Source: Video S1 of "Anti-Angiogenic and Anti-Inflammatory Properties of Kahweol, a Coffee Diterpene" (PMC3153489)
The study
The authors test whether kahweol affects blood vessel formation, using chick and quail egg membranes, zebrafish larvae, mouse aortic rings and cultured human endothelial cells.

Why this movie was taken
It is the untreated control, to be compared with a separate video of a larva kept for 24 h in 50 µM kahweol. It films a live 48 h zebrafish (Danio rerio) larva in the caudal region next to the vitellus (yolk), where the intersegmental vessels were examined. The study uses a transgenic line with a green fluorescent protein (G-RCFP) under a VEGF-R2 promoter to mark vessels, but these frames look like transmitted light with no fluorescence visible; whether this larva is from that line is not stated. Single panel; the pale patterned side margins and the small cross at the right are not part of the specimen. No clock or scale bar is printed, and frame interval and magnification are not given. The file has 50 frames, about 20 of them distinct.

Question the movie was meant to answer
Is there blood movement in the intersegmental vessels of an untreated larva, and if so, where and how steady is it?

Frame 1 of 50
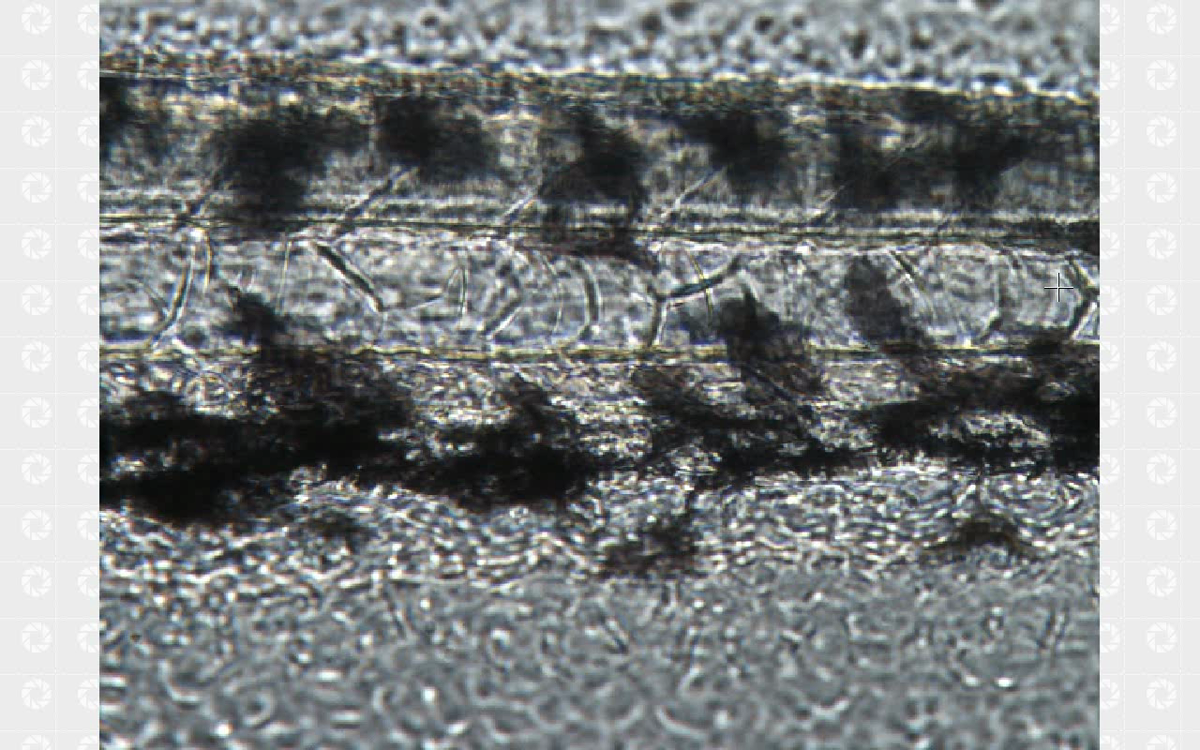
This is the trunk and tail of a living two-day zebrafish, where the heart should be driving blood along the axial vessels and up slender side branches. The notochord, the embryo's stiffening rod, runs lengthwise as a clear band between two sharp sheath lines; the curved partitions inside it are probably the boundaries of its large, fluid-filled vacuolated cells rather than vessels. Above it lie dorsal tissues, probably including the neural tube and muscle, and below it the axial vessels should run, where melanophores' dense melanin hides much of the tissue, with yolk probably beneath.

In zebrafish generally, intersegmental vessels sprout from the dorsal aorta under VEGF signalling, climb between somites and join a dorsal longitudinal vessel; by about 48 h many have opened and carry red cells. No vessel wall stands out here, but a few round, cell-sized bodies lie over the notochord and above it, where such vessels should climb. The sharper oblique lines just above the notochord fit segment boundaries.

This untreated larva sets the baseline for kahweol: blocked sprouting or lumen formation should leave segments unperfused, although a weak heart could do the same. The tissue looks intact and ordered, but one still frame cannot distinguish moving blood from stationary cells, so flow remains untested.

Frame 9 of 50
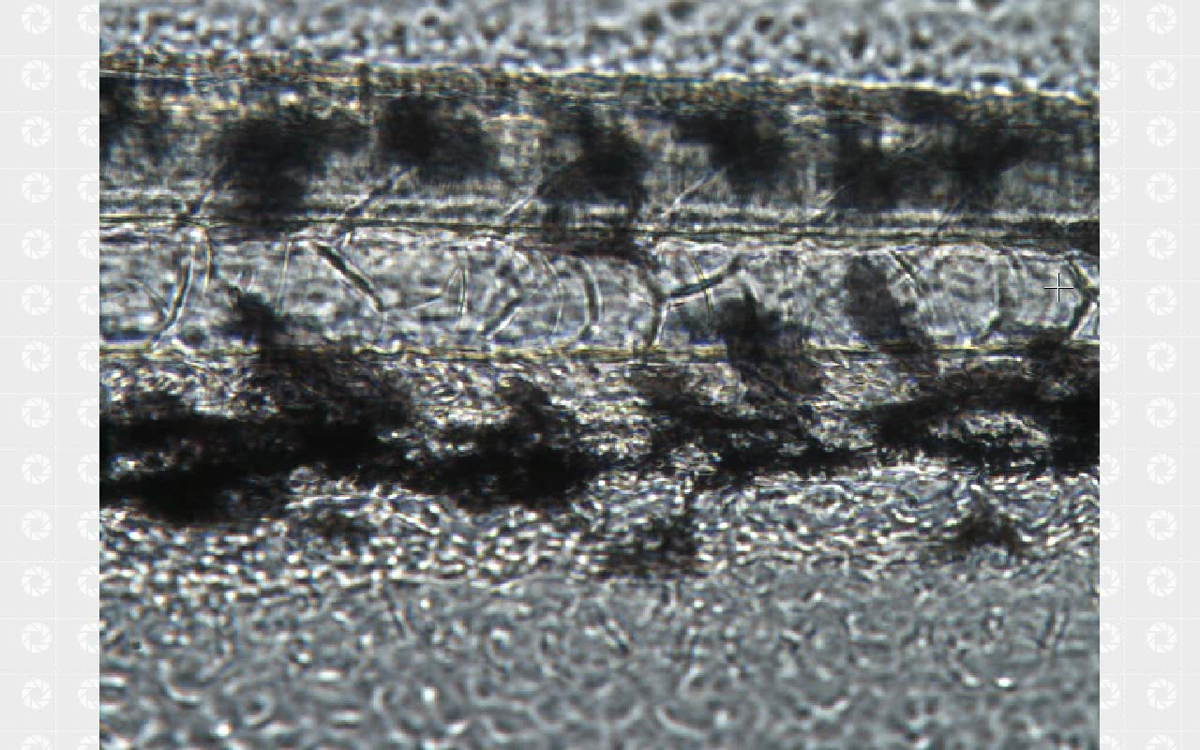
The heart is perfusing not only the axial vessels but also the intersegmental vessels. Single round blood cells appear, shift and are replaced along six upright tracks, one per segment, that rise from just beneath the notochord, cross it and climb through the muscle. Other cells run in file along the back, where these vessels join, so the dorsal longitudinal vessel is open too. Notochord, melanophores and segment lines hold still, which rules out body movement. The tracks stand more upright than the oblique lines above the notochord, and each cell is faint against the tissue, so they are easily overlooked.

Blood cells also rearrange densely in two axial bands. The one directly beneath the notochord is probably the dorsal aorta and the one below the main melanophore row the cardinal or caudal vein. Aortic cells are distinct at first, smear lengthwise at frame 6, then sharpen again, as blood surging and slowing with the heartbeat would do.

Cells move too far between images to be matched from one to the next, so direction and speed cannot be read in any of the intersegmental vessels.

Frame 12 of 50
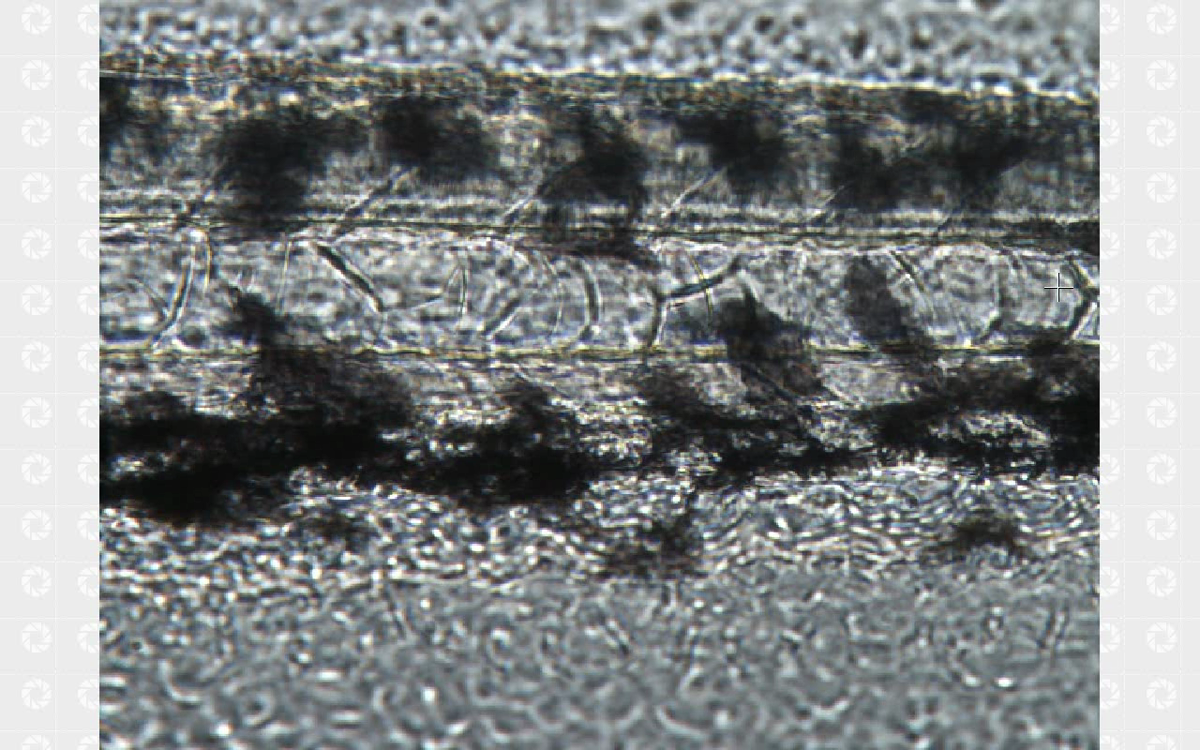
The heart appears to have driven a second fast phase through the presumed aorta. Just beneath the notochord, separate blood cells have given way to fine lengthwise streaks, as expected when cells travel appreciably during a single exposure. The notochord sheath and melanophore edges stay sharp, so neither defocus nor body movement explains the smearing.

In the lower band, cells have also changed places but mostly remain distinct grains, so blood there is probably moving more slowly. This contrast strengthens the artery-above, vein-below reading: in other zebrafish embryos aortic flow pulses strongly while flow in the cardinal vein is much smoother [PMC6294260]. Streaks show the axis of flow, not its direction.

The intersegmental vessels still carry blood, but not equally. Toward one end of the view three neighbouring vessels hold two or more cells each, now in new positions, while two vessels toward the other end show hardly any resolved cells. Red cells are probably entering these narrow branches a few at a time, so a vessel can look briefly empty without being closed.

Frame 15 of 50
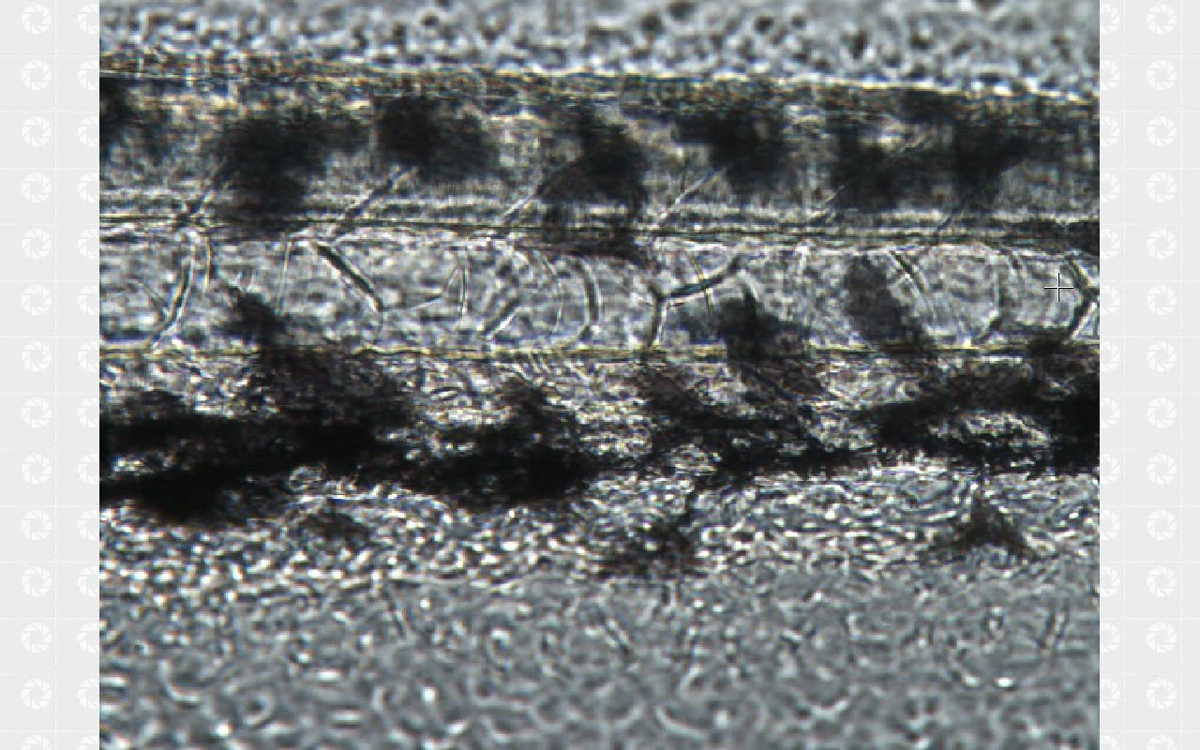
The surge in the presumed aorta has eased: beneath the notochord, the fine lengthwise streaks have broken up into short, curved outlines the size of single blood cells. Those cells are probably moving slowly enough between ejections to be caught individually. A repeated slow-fast-slow sequence fits pulsatile, heart-driven flow better than a one-off speed change, though the unknown frame interval still prevents a rate.

The presumed vein has also exchanged its cells, which stay recognisable as grains or short curves whether the aorta is fast or slow. Their differing outlines probably reflect how the packed, flattened cells happen to be turned. Melanophores overlapping both vessels look altered in outline, probably because different blood cells now lie across them, since pigment redistribution would normally be slower.

All six intersegmental vessels now show cells, including the two that had looked nearly empty, so those branches were open and only sparsely filled. Several cells lie singly with clear gaps between them, as expected for vessels barely wider than a red cell.

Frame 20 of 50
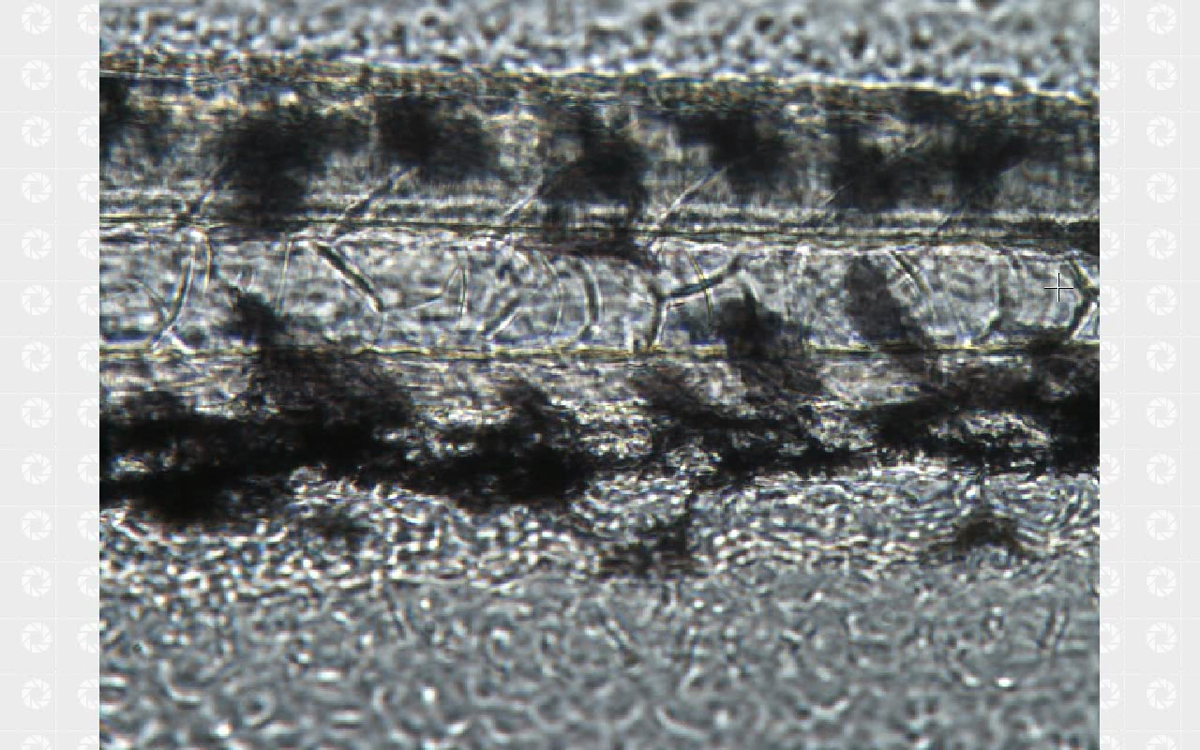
The heart appears to have driven a third fast phase through the presumed aorta. Beneath the notochord, blood cells are still separate grains early in the interval, then smear into fine lengthwise streaks by its end, while the sheath stays sharp. Repeated slow-then-fast flow strengthens the case for a pulse, though not for a rate. In the presumed vein, cells keep exchanging and stay granular, so the aortic surge is not matched there by comparable smearing.

Intersegmental vessels exchange blood at their roots as well as higher up. A cell sits in the vessel root at the notochord's lower edge in frame 20 where none lay in the image before. Three segments away, another vessel holds one cell and then two in its lower part, close to a bright body beside a partition base that is itself fixed tissue. Cells are present in all six vessels, and others keep passing along the dorsal longitudinal vessel, so blood crosses the notochord and reaches the back. Whether a given cell is climbing from the aorta or descending toward the vein cannot be told from these jumps.

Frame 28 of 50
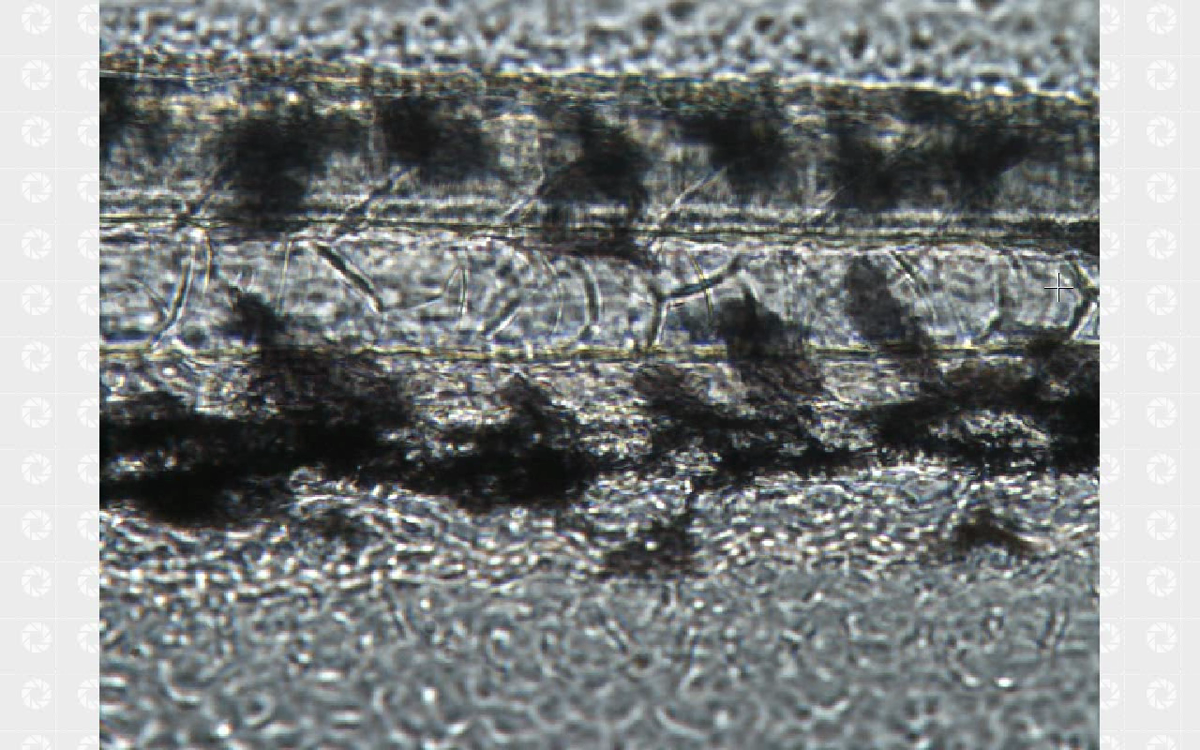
The presumed aorta has passed from its third fast phase into another slow one. The lengthwise streaks beneath the notochord give way to short, curved outlines of individual blood cells, which stay distinct for most of the interval and blur at its end. Three fast phases, each followed by slowing, fit ejection and relaxation of a beating heart, but repeated frames prevent timing either phase.

Venous blood keeps moving while aortic flow is slow, its cells rearranging in every new image without a clear change in how elongated they look. That fits a vein in which the pulse has been damped.

Intersegmental traffic is not uniform. In one vessel, one or two cells linger in the lower part across successive images, shifting only slightly, and are gone by frame 28; the bright body beside them at a partition base is fixed tissue. Its neighbours meanwhile swap their cells freely. Flow there was probably slow or wavering while the adjacent branches ran, either because little pressure difference existed between its two ends or because the cells briefly lodged in a narrow lumen.

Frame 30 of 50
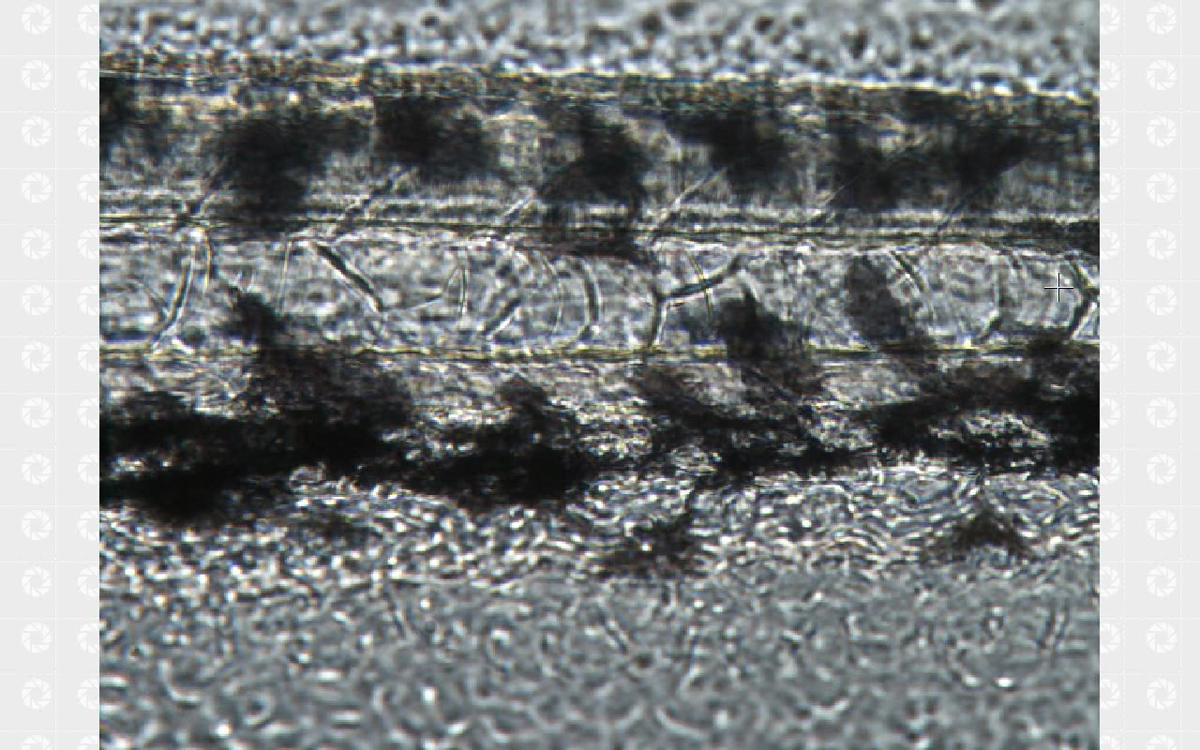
The heart appears to be driving a fourth fast phase through the presumed aorta. Beneath the notochord, the already blurring outlines of individual blood cells have given way to fine lengthwise streaks, while the sheath and notochord partitions stay sharp. The change falls in a single step after a repeated image, so its onset cannot be timed. Still, another fast phase makes pulsatile flow more convincing than irregular speed changes.

The presumed vein has again exchanged its cells but keeps the look of packed grains and short curves. It shows none of the smearing seen in the aorta, so venous speed is not visibly tied to the heartbeat.

All six intersegmental vessels hold blood cells at this step, several of them three or four at once, and the positions differ from those just before. These branches are therefore being fed as the aorta runs fast, although this single image cannot show whether the cells moved in a burst. The bright body near the partition base has not moved and is probably fixed tissue rather than an entering cell.

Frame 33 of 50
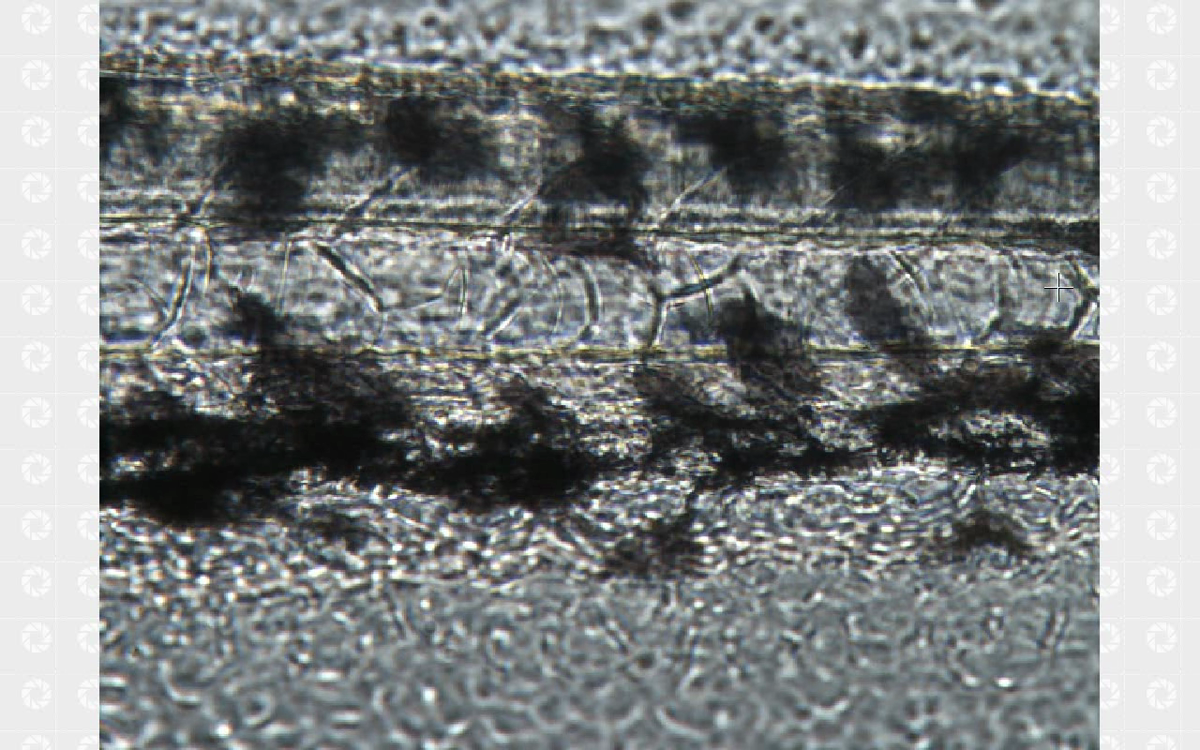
The presumed aorta is partly easing out of its fourth fast phase. Beneath the notochord, short, curved outlines of blood cells reappear among fine lengthwise streaks, as if the cells were moving at an intermediate speed. Outlined and streaked patches alternate along the vessel without an orderly progression from one end to the other, so they more likely reflect cells at different depths and turned different ways than a pressure wave passing along the wall. The change falls in one step after a repeated image, so the slowing cannot be timed.

Venous cells have exchanged places again and look as granular as before.

The intersegmental vessels keep their traffic through this slowing. Cells are present in all six, some replaced and some possibly displaced only a little, and more pass along the dorsal longitudinal vessel. A branch that held a short row of cells now has one clear cell, while another has gained a row, so cell number per vessel changes from one image to the next even though the supply as a whole continues.

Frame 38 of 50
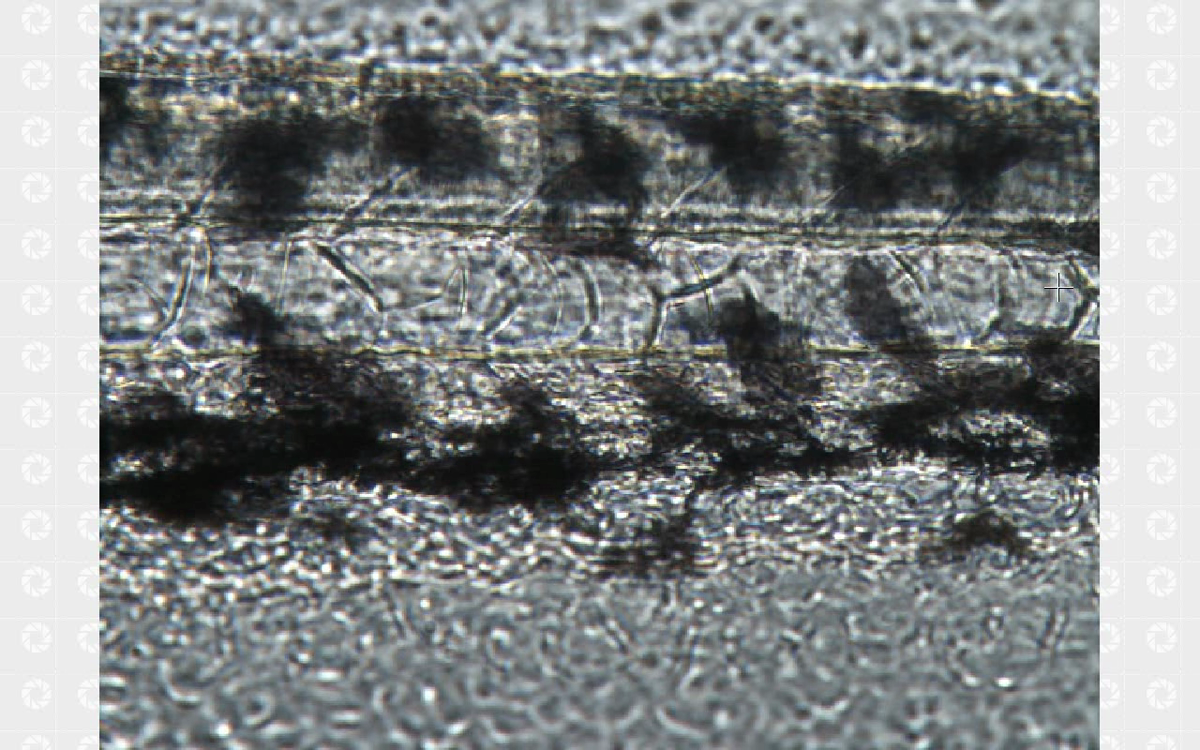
The presumed aorta quickens again before it slows. Beneath the notochord, fine lengthwise streaks first return along much of the vessel, then break up into the short, curved outlines of single blood cells by the end of the interval. The partial easing just before may have been a dip within one long fast phase or the end of a separate beat; with so few images per cycle the two cannot be told apart. Either way, flow again alternates between fast and slow, as a beating heart would produce.

The presumed vein keeps moving its cells throughout, with no clear response to either change.

Intersegmental blood continues in five of the six vessels, each holding two or more cells at the end of the interval. The remaining vessel, where cells had lingered earlier, first shows one cell and then none along its course over the notochord and muscle. It has probably run out of red cells for the moment rather than closed, but plasma flow cannot be seen, so a short stop is also possible.

